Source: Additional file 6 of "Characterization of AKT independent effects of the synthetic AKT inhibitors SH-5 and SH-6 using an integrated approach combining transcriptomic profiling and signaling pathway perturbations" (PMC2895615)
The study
The authors treat human colorectal cancer cell lines (SW480, HT29, HCT116) with SH-5 and SH-6, synthetic phosphatidylinositol phosphate analogues designed to block the kinase AKT. They examine AKT phosphorylation, cell shape, growth, gene expression and cell division.

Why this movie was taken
It is one of three recordings of SH-6 treated SW480 cells (Additional files 4 to 6), to be compared with a recording of control SW480 cells given only the solvent DMSO (Additional file 3). SH-6 was used at 10 µM. It is a single-panel bright-field view of live cells, with no fluorescent marker or stain. Recording began 24 h after the compound was added, and the images shown come from the period 24 to 48 h after treatment. Pictures were taken every 30 s and joined at 25 pictures per second; about half of the file's frames appear to be duplicates. No clock or scale bar is visible in the two frames checked, and the scale is not stated.

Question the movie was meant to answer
How do SW480 cells go through division in the presence of SH-6, compared with solvent-treated cells?

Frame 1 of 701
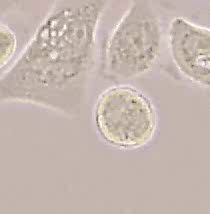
A rounded SW480 colorectal cancer cell, probably in mitosis, sits among spread interphase neighbours after at least 24 h in SH-6. Dividing adherent cells normally loosen their focal adhesions, while a contractile actomyosin cortex and raised internal pressure pull them into a sphere, giving the spindle room to align chromosomes. Once every kinetochore is attached, the checkpoint releases the cell into anaphase; an actomyosin ring then cleaves it and the daughters respread. AKT, recruited to the membrane by PIP3, supports survival and growth and, in other cells, G2/M progression. SH-6 was designed to block it, so the recording asks whether rounding, chromosome separation, cleavage and respreading still run to completion.

At this moment the central cell is a nearly perfect sphere, thick enough to refract strongly at its rim, with no furrow. No nuclear outline or metaphase plate can be resolved, so prometaphase or metaphase is a guess, and a cell that has merely lost adhesion remains possible; its smooth, unblebbed surface argues against active apoptosis. The neighbours remain attached and flattened. One broad cell carries a cluster of clear, refractile bodies, either vacuoles or lipid droplets; whether SH-6 caused them cannot be judged without the DMSO control.

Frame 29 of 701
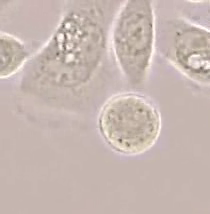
The rounded cell is holding its mitotic-like state while its interphase neighbours crawl and reshape. Over roughly 7 to 14 minutes, depending on how many frames are duplicates, it stays spherical and shows no elongation or furrow. Its granules shift position beneath the smooth surface, so the cytoplasm is still moving. This fits a cell waiting in prometaphase or metaphase, but the interval is too short to call an SH-6 delay.

The vacuole-bearing cell withdraws its long corner beside the left neighbour, then extends a thin, ruffled sheet into open space. Probably actomyosin pulls in the rear after adhesions release, while Arp2/3-driven actin pushes the new margin. The left neighbour advances until it touches this cell, and the cell above the sphere narrows into a spindle shape tapering toward it. Thus 10 µM SH-6 has not abolished motility; how much AKT activity remains cannot be read here. The refractile bodies travel together with their cell, consistent with internal vacuoles or droplets.

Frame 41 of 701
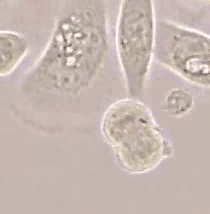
The SH-6-treated cell leaves metaphase and begins cytokinesis, which confirms that it was mitotic and rules out simple loss of adhesion. It first loses its circular outline, then elongates along an oblique axis and pinches at its middle, first on the side facing the vacuole-bearing cell and then on the other. Elongation to a two-lobed shape takes only about 1.5 to 3 minutes, depending on duplicate frames. Underneath, the checkpoint has presumably been satisfied: separase cuts cohesin, the anaphase spindle lengthens, and midzone signals activate RhoA at the equator to assemble the actomyosin ring. Darker patches in both lobes may be the separating chromosomes, but bright-field cannot confirm this.

A small bud on the outer lobe is probably a bleb relieving pressure, though attached debris is possible. SH-6 has therefore not blocked anaphase onset or furrow ingression here; whether abscission succeeds is still open. The vacuole-bearing cell keeps pushing out its thin margin.

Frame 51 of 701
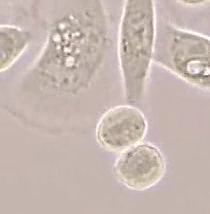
The contractile ring finishes closing, turning the dividing SW480 cell into two rounded daughters of similar size. The furrow deepens from both sides and narrows the broad waist to a small contact within about 2 to 4 minutes, and the lobes then change little. Myosin II probably drives this constriction of the actin ring, squeezing the midzone microtubules into a midbody too small to resolve here. A darker band lies across each lobe during ingression, strengthening the case that chromosomes went to both daughters, though bright-field cannot show whether they were shared equally.

The bud on the outer lobe disappears, returns and disappears again, which favours a bleb over debris; polar blebs are thought to vent pressure raised by the furrow. SH-6 therefore has not stopped furrowing in this cell. Abscission remains untested: in other cells the daughters stay bridged for an hour or more, and a failed bridge can let them fuse again. Neither daughter has begun to respread, while the vacuole-bearing cell extends its thin margin further.

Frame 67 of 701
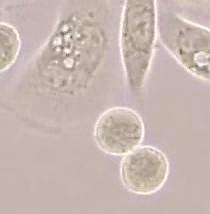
The two daughters round up into separate-looking spheres, as expected once the contractile ring has finished and cortical tension evens out around each cell. Over roughly 4 to 8 minutes the inner daughter changes from oval to nearly circular, the outer one loses its small marginal bumps, and their centres move slightly apart until they meet at only a narrow contact. The blebbing has therefore subsided, consistent with cortical actin sealing the surface. The dark band in the inner daughter breaks into scattered granular texture; chromosomes may be decondensing, but no new nucleus is resolved. A midbody bridge probably still links the pair, and neither has respread.

The neighbours are withdrawing. The left cell pulls in its pointed tip and becomes blunt, perhaps retracting after contact with the vacuole-bearing cell. The spindle-shaped cell narrows its end to leave a faint sheet near the daughters, while its right neighbour's edge draws back, probably through actomyosin pull against remaining adhesions. The vacuole-bearing cell's front margin has stopped clearly advancing.

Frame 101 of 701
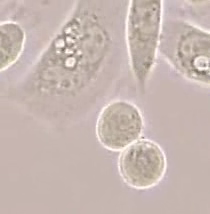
The two daughters stay rounded and paired, holding cortical tension instead of starting to respread. Over roughly 8 to 17 minutes neither puts out a flat margin, and the distance between their centres stays constant, so the small separation seen as they rounded up has stopped. Their midbody bridge is probably still intact; a small dark speck appears at the edge of their contact late on, but bright-field cannot tell a midbody from a granule or debris. A faint rounded texture in the inner daughter may be a re-forming nucleus. The delay is too short to blame on SH-6.

The spindle-shaped cell briefly spreads a faint sheet at its tip, then retracts it to a thin tail, as expected when protrusion fails to build lasting adhesions and actomyosin pulls it back. The vacuole-bearing cell loses its ruffled front and draws in its outer flank. The right neighbour's free edge becomes less refractile, probably as it flattens, and its nucleus becomes clearer, while the left cell's blunt end edges forward. Motility continues, but protrusions remain short-lived.

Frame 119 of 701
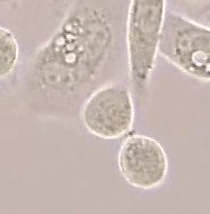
The inner daughter begins to respread, ending the rounded pause while its sister lags. Over roughly 4 to 9 minutes its outline bulges and its refractile rim opens on the side facing the spindle-shaped and vacuole-bearing cells, so the sphere becomes a blunt teardrop. As mitotic kinase activity falls, integrin adhesions probably re-form and Rac-driven actin pushes a thin margin there; attachment to a neighbour pulling on it could contribute. SH-6 has therefore not prevented this cell from starting to spread.

The inner daughter also shifts away from its sister, which becomes slightly oval, and their broad contact shrinks to a small gap. The dark speck grows more distinct and stays between them, which favours a midbody remnant or bridge over a stray granule. Abscission is still unproven.

The vacuole-bearing cell draws its lower margin back to a blunter edge, and the left cell retreats. The spindle-shaped cell's thin tail broadens into a faint sheet, continuing its short-lived protrusions.

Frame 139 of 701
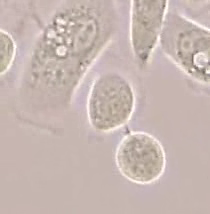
The inner daughter is moving and spreading away from its sister, stretching the link between them. Over roughly 5 to 10 minutes it shifts toward the space between the vacuole-bearing and spindle-shaped cells and lengthens into an oval. Its leading end loses the refractile rim, probably because a thin actin-rich sheet is flattening onto the substrate there. The vacuole-bearing cell's flank peels away without snapping the daughter back, which favours active spreading over pulling by that neighbour.

The dark speck becomes a short strand spanning the widening gap, strengthening the case for a midbody bridge and against stray debris. Abscission, normally ESCRT-III-driven membrane cutting, is therefore probably still incomplete. The outer daughter stays rounded and drifts slightly after its sister, perhaps tethered by the bridge.

The vacuole-bearing cell's newly freed edge straightens as its body shifts away, while a faint ruffle lies beyond its lower margin. The spindle-shaped cell withdraws its tip and faint sheet, probably by actomyosin contraction.

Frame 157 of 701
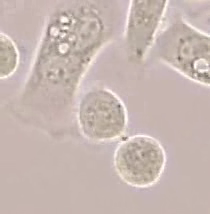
The inner daughter abandons its first attempt to spread and tries again in a new direction, still joined to its sister. Over roughly 4 to 9 minutes, its leading end regains a refractile rim and pulls back toward the sister as the cell rounds. The rim then fades on the side facing the vacuole-bearing cell, and the cell shifts that way. The new adhesions probably failed under cortical tension, aided perhaps by pull from the bridge, before Rac-driven protrusion resumed elsewhere. My earlier reading of steady separation was premature.

The strand between the daughters shortens into a compact dark speck that stays at their junction, consistent with a slackening midbody bridge, though abscission cannot be read from this. The outer daughter remains spherical.

The vacuole-bearing cell extends a thin, ruffled sheet below its body and past the inner daughter's flank, while its sides draw in and become more refractile: actin pushes the front as actomyosin narrows the body. The spindle-shaped cell's tip flattens and broadens again, and the left cell edges forward.

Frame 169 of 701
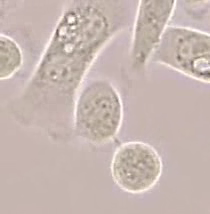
The inner daughter keeps its second spreading attempt going and flattens at both ends, while its sister stays spherical. Over roughly 3 to 6 minutes it lengthens from a near-sphere into an oval along the vacuole-bearing cell's flank. Its refractile rim fades at the end away from its sister, then at the lower corner beside that neighbour. New integrin adhesions are probably holding this time, and the neighbour's flank may guide the elongation. Dark spots show more clearly inside the flattening cell; they could be granules or re-forming nucleoli, but no nuclear envelope is resolved.

The gap between the sisters widens and the speck draws out into a short strand again. This repeated slackening and stretching supports an elastic midbody bridge, so abscission is probably still pending.

The vacuole-bearing cell's upper body and the spindle-shaped cell shift toward the right neighbour, whose upper corner draws in. The vacuole-bearing cell's lower sheet stays put, probably anchored by adhesions as the body slants away.

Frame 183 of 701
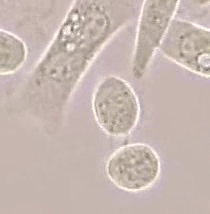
The inner daughter gives up its second spreading attempt, so the note that its new adhesions were holding was premature. Over roughly 3.5 to 7 minutes it separates from the vacuole-bearing cell. A refractile rim returns first along that freed flank and later at the end away from its sister, leaving a compact oval. Probably cortical actomyosin tension again outpulls immature integrin adhesions, and losing the neighbour's flank may remove a support. Repeated attempts show that protrusion can start under SH-6, but not whether SH-6 weakens adhesion.

The strand between the sisters swings with the inner daughter and stays attached, its dark spot ending close to the outer daughter. This still fits a midbody bridge with abscission pending. The outer daughter leaves its spherical shape and becomes slightly oval, without a clear spreading margin.

The vacuole-bearing cell withdraws its flank and part of its lower sheet, which was evidently only partly anchored. The spindle-shaped cell's sheet gives way to a narrow, blunt tip, while the left cell advances.

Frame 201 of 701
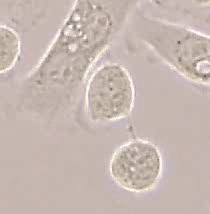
The inner daughter pulls away from its sister again and draws the bridge into its clearest form yet. Over roughly 4.5 to 9 minutes it shifts up against the vacuole-bearing cell's flank, and the link becomes a thin strand, about half a daughter's diameter long, with a dark spot partway along it: the form expected of microtubule-rich arms flanking a midbody. Abscission is probably still pending. The daughter's rim opens at the lower corner beside the neighbour, where a faint ruffled margin appears, probably a third spreading attempt, although that sheet could belong to the vacuole-bearing cell. The outer daughter returns from oval to nearly spherical, so its sister's spreading attempts remain unmatched.

The spindle-shaped cell's process vanishes within about 0.5 to 1 minute, while the daughters and other neighbours change no more than usual, so no stretch of recording has been skipped. This suggests tension-driven recoil after its adhesions failed, much faster than its earlier retractions. A flat sheet of the right neighbour now spans the vacated space; it may have lain partly beneath the process already. The left cell retreats.

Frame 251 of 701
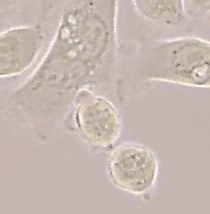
The inner daughter abandons its third spreading attempt and then starts blebbing, a sign of a strained cortex. Over roughly 12.5 to 25 minutes it tapers along the vacuole-bearing cell's flank, rounds up and returns toward its sister. In about the last 5 to 10 minutes small bulges form along its sister-facing edge. In the last 2 to 4 minutes its main body loses about a third of its projected area, while a clear, nearly granule-free bulge appears at the end away from the sister. Actomyosin pressure has probably pushed membrane off weakened cortex, letting fluid in ahead of granules. This could be blebbing during failed respreading or early apoptosis, which reduced AKT survival signalling would favour. Blebbing alone is weak evidence for a drug effect, since the daughters in the DMSO recording also bleb heavily. Persistence and further shrinkage would support death.

The outer daughter also gains small marginal bumps. The strand between the sisters shortens as they approach, then fades midway through the interval. A dark speck later lies at their junction, but it could equally be one of the blebs. Abscission therefore remains unresolved.

The vacuole-bearing cell spreads into the vacated space and flattens. The left cell advances against it, while the right neighbour draws back its tapered end, so the interphase cells remain motile.

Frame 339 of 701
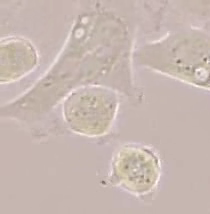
The inner daughter recovers from its blebbing and flattens, so my suggestion of early apoptosis now looks unlikely for this cell. Over roughly 22 to 44 minutes its clear bulge disappears early and its body regains size, as expected when actin rebuilds under a bleb and myosin pulls it back. Small protrusions briefly return, then the cell stretches into a spindle along the vacuole-bearing cell, shortens, and ends broader and less refractile: another spreading attempt that is not yet stable.

The sisters separate, touch midway, then part again, about as far as when the bridge was last stretched, but now no strand can be seen. Either abscission has occurred or the bridge has become too thin to resolve, and bright-field cannot decide between them. A dark speck that comes and goes beside the outer daughter floats free of it, so it is probably debris; a released midbody remnant cannot be excluded. That daughter stays round, its blebs coming and going, so its recovery lags.

The vacuole-bearing cell draws out a long tail, while some refractile bodies fade, through focus or turnover. The right neighbour extends its tip toward it.

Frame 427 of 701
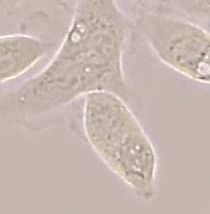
The sisters appear to undo their division: the furrow regresses and they merge into one spindle-shaped body. Within roughly 7 to 15 minutes the inner daughter, flattened into a broad teardrop, returns to touch its sister. Over a similar period their narrow neck widens, the boundary fades and one smooth outline encloses both. A bridge too thin to resolve probably kept their cytoplasm continuous, and cortical tension widened it once the midbody no longer held it narrow. Tight adhesion or overlap could mimic this, but the lost boundary and shared outline favour fusion.

The outer daughter's refractile granules stay at its end, so contents have not fully mixed. The product should be binucleate, though no nuclei are resolved. One failed cytokinesis under SH-6 cannot establish cause without the DMSO control; disturbed phosphoinositide signalling at the bridge is one guess.

The outer daughter's blebs largely subside as it merges. The vacuole-bearing cell first retracts from the inner daughter, then spreads back against the merged body.

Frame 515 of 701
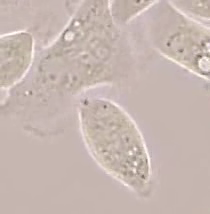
The merged daughters remain one body over roughly 22 to 44 minutes, which strengthens the case for a regressed furrow over two cells briefly overlapping. No cleft or internal boundary returns while the body changes shape as a unit, as a shared cortex would. It detaches from the vacuole-bearing cell, then its broad inner end loses its refractile rim and flattens toward that neighbour, probably through new Rac-driven protrusion. The rim later returns and the body narrows into a lens, so this spreading attempt also fails. Refractile granules stay at the outer daughter's end, showing that any cytoplasmic mixing is still incomplete. Two nuclei are expected but not resolved.

The vacuole-bearing cell flattens enough to reveal rounded areas with dark, nucleolus-like spots; it may be binucleate itself, but its history is unseen. It spreads to meet the right neighbour, then that contact loosens. The left cell presses against it, then becomes blunt and pulls back, leaving a small bulge at its edge.

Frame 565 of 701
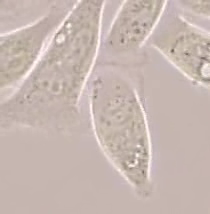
The merged body makes its broadest spreading attempt so far, and it does so as one cell. Over roughly 12.5 to 25 minutes its inner end loses the refractile rim, moves toward the cells above and flattens. A thin sheet with faint ruffle lines appears ahead of it, probably Rac-driven actin on new integrin adhesions, though part of the sheet could belong to a neighbour. No cleft returns, again favouring furrow regression. As the inner half thins, a rounded area with a nucleolus-like spot emerges, perhaps one re-formed nucleus; a second is not resolved, so binucleation remains unproven. Refractile granules still cluster at the outer daughter's end.

The vacuole-bearing cell gives up the flank facing this sheet. Its broad margin narrows to a pointed corner held at one site, then withdraws quickly into a straight, refractile edge, as expected when actomyosin pulls in the margin after its last adhesion releases. The cell above advances into the freed space, and the left cell pushes forward along the opposite flank.

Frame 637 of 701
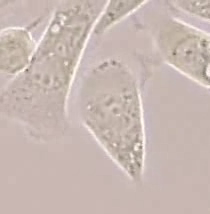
The merged body finally holds a spread and polarises like a migrating cell. Over roughly 18 to 36 minutes its inner end broadens into a flat front with dark granules in an arc behind a faint margin. The refractile rim facing the vacuole-bearing cell then fades, while the outer end tapers to a tail and withdraws its small clear tip. Rac-driven protrusion has probably outlasted cortical tension at the front, with actomyosin gathering in the rear. No cleft returns, so furrow regression remains the best reading. A clear area with nucleolus-like spots stands out in the middle, probably a nucleus; a second is still unresolved and could lie beneath the granule-rich tail.

The left cell retracts into a thick, rounded form with a thin fibre left at its upper corner. This may be mitotic rounding or simply lost adhesion; no chromosomes are resolved.

The vacuole-bearing cell pushes out a ruffled lower margin, then partly retracts it, and its flank separates from the merged body. The cell above withdraws its tip, while the right neighbour flattens toward the vacated space.

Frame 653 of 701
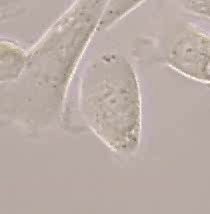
The merged body releases its tail and pulls its rear in, but its front does not advance, so it shortens rather than completing a migration step. The pointed rear holds at first, then becomes a smooth, blunt end within about 1.25 to 2.5 minutes. That speed suggests that the last rear adhesions gave way under actomyosin tension. The flank facing the vacuole-bearing cell becomes refractile as the body thickens, then its lower part fades. Faint sheets finally appear there and just beyond the rear, probably renewed Rac-driven protrusion, so front-rear polarity is weakening; the flank sheet could belong to the neighbour.

The central nucleolus-like spots persist and the refractile granules are carried forward with the rear. No cleft returns, and no second nucleus is resolved even as the tail is drawn in.

The left cell stays thick and shifts away without a furrow, leaving mitosis unproven. The vacuole-bearing cell's upper body narrows and slants toward the cell above, while the right neighbour withdraws, leaving faint ruffled sheet in front of it.

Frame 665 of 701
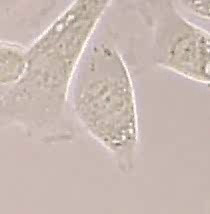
The merged body now protrudes at both ends, so the weakening of its front-rear polarity continues. Over roughly 3 to 6 minutes a small, clear, granule-free sheet grows out beyond the granule-rich rear, where the tail was recently withdrawn, while the opposite end narrows and carries its dark granules slightly forward. The refractile line along the flank facing the vacuole-bearing cell fades early, and that side flattens toward the neighbour. Probably Rac-driven actin is restarting wherever rear contraction has eased, leaving two competing fronts and little net travel. No cleft returns, and the central nucleolus-like spots persist without a second resolved nucleus. Granules brighten in several cells together, which suggests a focus shift rather than a change in their contents.

The cell above withdraws its tip from the vacuole-bearing cell's flank within about 2 to 4 minutes, probably after its adhesions release. The faint sheet between the vacuole-bearing cell and the merged body disappears, and a ruffle-like line later lies below the former. The right neighbour draws out a pointed corner toward the merged body.

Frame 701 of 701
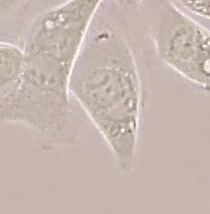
The merged body repolarises and spreads further as one cell, so my reading of two competing fronts lasted only briefly. Over roughly 9 to 18 minutes its inner end advances, opening a wider, nearly clear sheet ahead of the nucleus while scattered dark granules gather into a compact cluster near the margin. The rim facing the right neighbour fades as that side flattens, and the rear sheet narrows into a granule-free tail. Rac-driven protrusion probably dominates the front again, with actomyosin tension straightening the rear flank, which now meets the vacuole-bearing cell's edge. Some refractile granules move forward beside the nucleus, so contents are redistributing at last. Its nucleolus-like spots sharpen, but a second nucleus is never resolved.

The right neighbour withdraws its pointed corner early, while the vacuole-bearing cell flattens its upper flank. The left cell never divides here.

The recording thus ends with anaphase and furrowing completed but separation apparently reversed; binucleation remains inferred, and attributing it to SH-6 requires the DMSO comparison.

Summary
A dividing SW480 cell uses a contractile cortex to round up, a spindle to separate chromosomes, an actomyosin ring to cleave, and adhesion plus actin protrusion to respread; lasting separation needs abscission of the midbody bridge. Times are ranges because of duplicate frames. The cell stayed round until about 10–20 min, then elongated and furrowed into two similar daughters by 13–25 min (frames 41–51). They remained paired spheres to about 25–50 min. From 30–60 min the inner daughter repeatedly tried to spread and failed, stretching and slackening a probable midbody bridge, while its sister stayed round (frames 119–201). The bridge was last resolved at about 1–2 h, just before the inner daughter blebbed and recovered. The sisters were well apart with no visible strand at 1.4–2.8 h (frame 339), then apparently merged by 1.8–3.6 h (frame 427). No cleft returned, and the single body spread and polarised by the end, at 2.9–5.8 h (frame 701). Neighbours kept crawling, with short-lived protrusions.

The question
Largely answered for this cell. With SH-6 present it entered anaphase and completed furrow ingression (frames 41–51), but separation appears to have reversed: linked daughters (frames 101 to about 229) became one body 1.6–3.1 h after furrow closure (frames 339–427), which persisted to frame 701. The companion recordings agree. In the DMSO movie two cells divide and both pairs are still separate when it ends, several hundred frames after furrow closure. In the other two SH-6 movies the furrow also closes and the daughters later merge, in Additional file 5 into a body with two nuclei side by side. The likeliest failure is therefore late, at bridge stability or abscission. Limits remain: mitotic entry was not recorded here; chromosomes and membranes are unlabelled, so fusion after completed abscission or close overlap is not strictly excluded, and binucleation of this cell is inferred. Three SH-6 cells against two control divisions, chosen for display, support an association with SH-6 but give neither its frequency nor its dependence on AKT.

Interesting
1. The vacuole-bearing neighbour shows two rounded areas with nucleolus-like spots (frames 183 and 515). It may be binucleate from an earlier failed division. Confidence is low to moderate, since its history is unseen. DNA and lamin staining, with counts in DMSO and SH-6 cultures, would test this.

2. The sisters behaved unequally: only the inner one made repeated early spreading attempts, and refractile granules stayed at the outer daughter's end long after merging (frame 515). Unequal spreading and blebbing are probably not SH-6 effects, because in the DMSO movie one sister also spreads early while the other stays round and blebs. Unequal adhesion, organelle inheritance or a nearby cell could explain it. Labelling paxillin, lysosomes and lipid droplets, and tracking isolated pairs, would help.

3. The inner daughter's traction repeatedly stretched the bridge, yet separation reversed. Traction has been reported to act both ways: in HeLa cells high bridge tension holds back ESCRT-III assembly and its release triggers abscission (PMC9730121), whereas in fibroblasts returning to a substrate, pulling can rupture the bridge without ESCRT (PMC5823655). Here the bridge slackened several times without lasting separation, so the abscission machinery or midbody anchorage may itself be impaired. This is a guess. Live tubulin, CHMP4B and membrane markers, on micropatterns controlling spreading and with a second AKT inhibitor, would separate these.

